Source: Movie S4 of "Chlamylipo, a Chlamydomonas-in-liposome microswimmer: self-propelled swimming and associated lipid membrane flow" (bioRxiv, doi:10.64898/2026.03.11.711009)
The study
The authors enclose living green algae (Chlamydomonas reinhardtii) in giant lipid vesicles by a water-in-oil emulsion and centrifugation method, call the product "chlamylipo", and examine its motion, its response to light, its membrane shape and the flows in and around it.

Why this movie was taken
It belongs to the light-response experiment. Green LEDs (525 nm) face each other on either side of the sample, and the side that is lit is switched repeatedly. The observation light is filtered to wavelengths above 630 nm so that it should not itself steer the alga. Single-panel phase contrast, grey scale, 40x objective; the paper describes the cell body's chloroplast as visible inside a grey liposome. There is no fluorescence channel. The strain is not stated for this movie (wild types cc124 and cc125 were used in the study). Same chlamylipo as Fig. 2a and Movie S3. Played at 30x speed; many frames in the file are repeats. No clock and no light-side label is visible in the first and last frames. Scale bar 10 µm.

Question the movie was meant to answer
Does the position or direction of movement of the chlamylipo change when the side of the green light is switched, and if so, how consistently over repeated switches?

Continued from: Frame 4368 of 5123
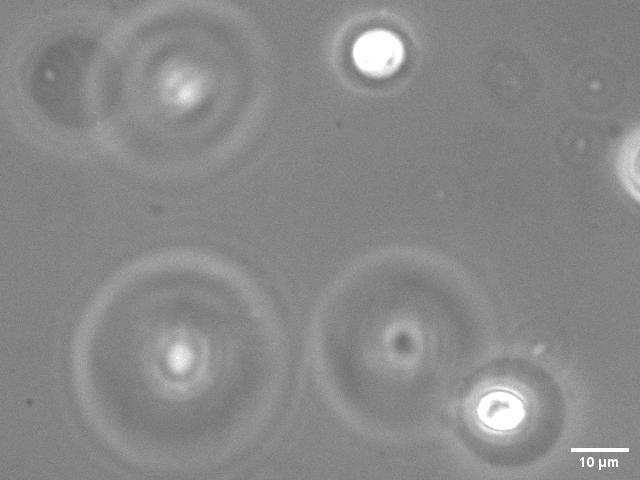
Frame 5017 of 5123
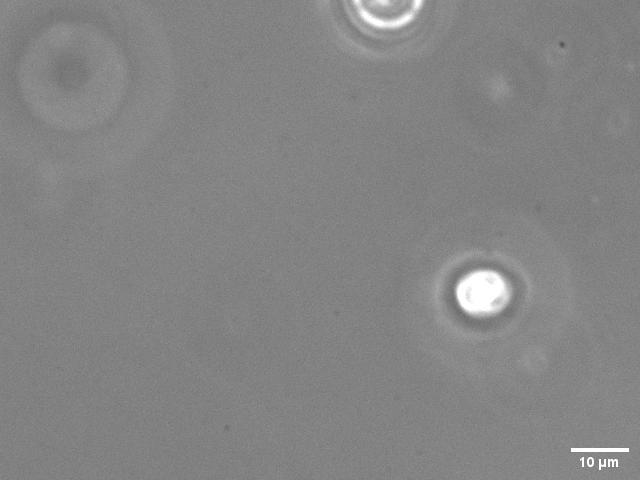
The alga turns its vesicle around twice more, making fifteen reversals. While small bodies hold still, the chlamylipo turns near frame 4413, crosses about 88 µm, turns again near frame 4744, and comes back about 75 µm. These turns come about 335 and 330 frames after the ones before, which still suits timed light, again without the lamp in view.

Propulsion is mostly sustained at about 34–40 µm per 108 frames, with one shorter step after the last turn. Sideways drift changes sign, so the path is not simply retraced. The alga changes sides in the vesicle at each turn, ending about 1 µm behind its centre, and rim specks largely collect at the rear, consistent with membrane flow or vesicle rotation.

By frame 5017 the rim is only a faint ring, but stationary bodies also change contrast, so focus has shifted. The alga's unchanged pace, far below that of presumed free swimmers, argues that it remains enclosed.

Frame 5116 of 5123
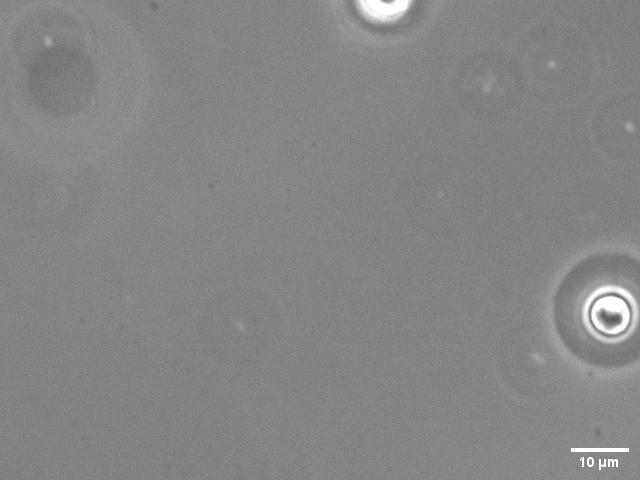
The alga nearly stalls its vesicle just as a sixteenth turn falls due, though no reversal is visible yet. While small bodies hold still, the chlamylipo advances about 19 µm at its usual pace up to frame 5083, then only about 2 µm by frame 5116, with a sideways shift of roughly 3 µm. Meanwhile the alga moves from just over 1 µm behind the vesicle's centre to almost exactly central, looks rounder, and brings a large dark patch near its middle. Similar signs came with earlier turns, so the cell is probably pivoting partly out of the focal plane rather than ceasing to beat.

The rim returns sharply with focus, confirming that the alga stayed enclosed. Dark specks trail the rim and then fade, while a bright speck nearby stays put as the vesicle passes, so it is not attached.

Overall, fifteen reversals spaced mostly near 300 frames strongly suggest repeated light-driven steering from inside the vesicle. The first followed a known switch and was toward the new light, according to the lighting given for Movie S3; matching the later ones still needs the lamp record.

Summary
A living alga propels the vesicle that encloses it, and steers it. The vesicle, about 20 µm wide, looks nearly round throughout, but beat-by-beat deformation is too fast to follow here, so membrane flow and brief protrusions, as filmed in another chlamylipo (Movie S5), are both possible means. In free cells, Chlamydomonas scans light with its eyespot as it rolls and steers by shifting the balance between its two cilia (PMC7617974). Here the chlamylipo reversed fifteen times along nearly one axis, near frames 307, 612, 965, 1280, 1531 and 1832, then repeatedly until 4744, on average about 317 frames (21 s, timed against Movie S3) apart. Crossings averaged about 87 µm. Between turns it kept a similar pace in both directions, about 32–40 µm per 108 frames or nearly 5 µm/s, while small neighbouring bodies stayed put. The alga sat about 1–2 µm behind the vesicle's centre with a large dark spot rearward, and both changed sides at turns, so it reoriented instead of swimming backward. Most turns were tight and slowed the vesicle, but the thirteenth (frames 3943–4265) was a broad arc without slowing. By frame 5116 the vesicle had nearly stalled as a sixteenth turn fell due.

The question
Largely yes. Direction and position change repeatedly and consistently: fifteen reversals, with no expected turn clearly missed. Frames 2729–2806 show a turn in progress, 3059–3235 a reversal near 3088, and 3943–4346 a late, gradual one. Steady bodies rule out bulk flow as the main cause, and the regular rhythm favours switched light over random turning. The lit side never appears in these frames, but Movie S3 covers the first crossing and return. With the lighting the study gives for it, the cell swam toward the lit side and reversed about 1.5 s after the switch, toward the new light, so its response then was positive phototaxis. The authors' legend attributes over 16 turns and about 1.2 mm of travel to repeated switching, which fits this count. Later turns cannot be matched to switches one by one, and their intervals vary from about 250 to 395 frames, so delays after the first stay unmeasured. The full lamp record and a constant-light control would settle it.

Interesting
1. The alga stays about 1–2 µm behind the vesicle's centre on legs in both directions (frames 760, 2113, 4346). Its forward cilia may push against fluid or membrane ahead and hold the body back. The position is well supported, the cause a guess; in Movie S5 another alga sits toward its ciliary side, so this may not be general. High-speed imaging of the cilia in vesicles of different sizes could test it.

2. The alga looks rounder and more central around some turns (frames 3088, 3671 and the stall at 5116), and the vesicle blurs at 3719 while a fixed body keeps its focus. It may pivot out of the focal plane, changing height. I am moderately sure. Three-dimensional tracking would tell.

3. Rim specks mostly gather at the rear after turns. In frames 2729–2806 a dark body swung about 115° around one flank of the vesicle while a speck on the other flank seemed to go the opposite way round. That favours membrane flow over a simple in-plane spin of the vesicle, but the speck's identity is uncertain and a tilting rotation remains possible. Labelled lipid domains, or beads fixed to the membrane, tracked through reversals could separate them.

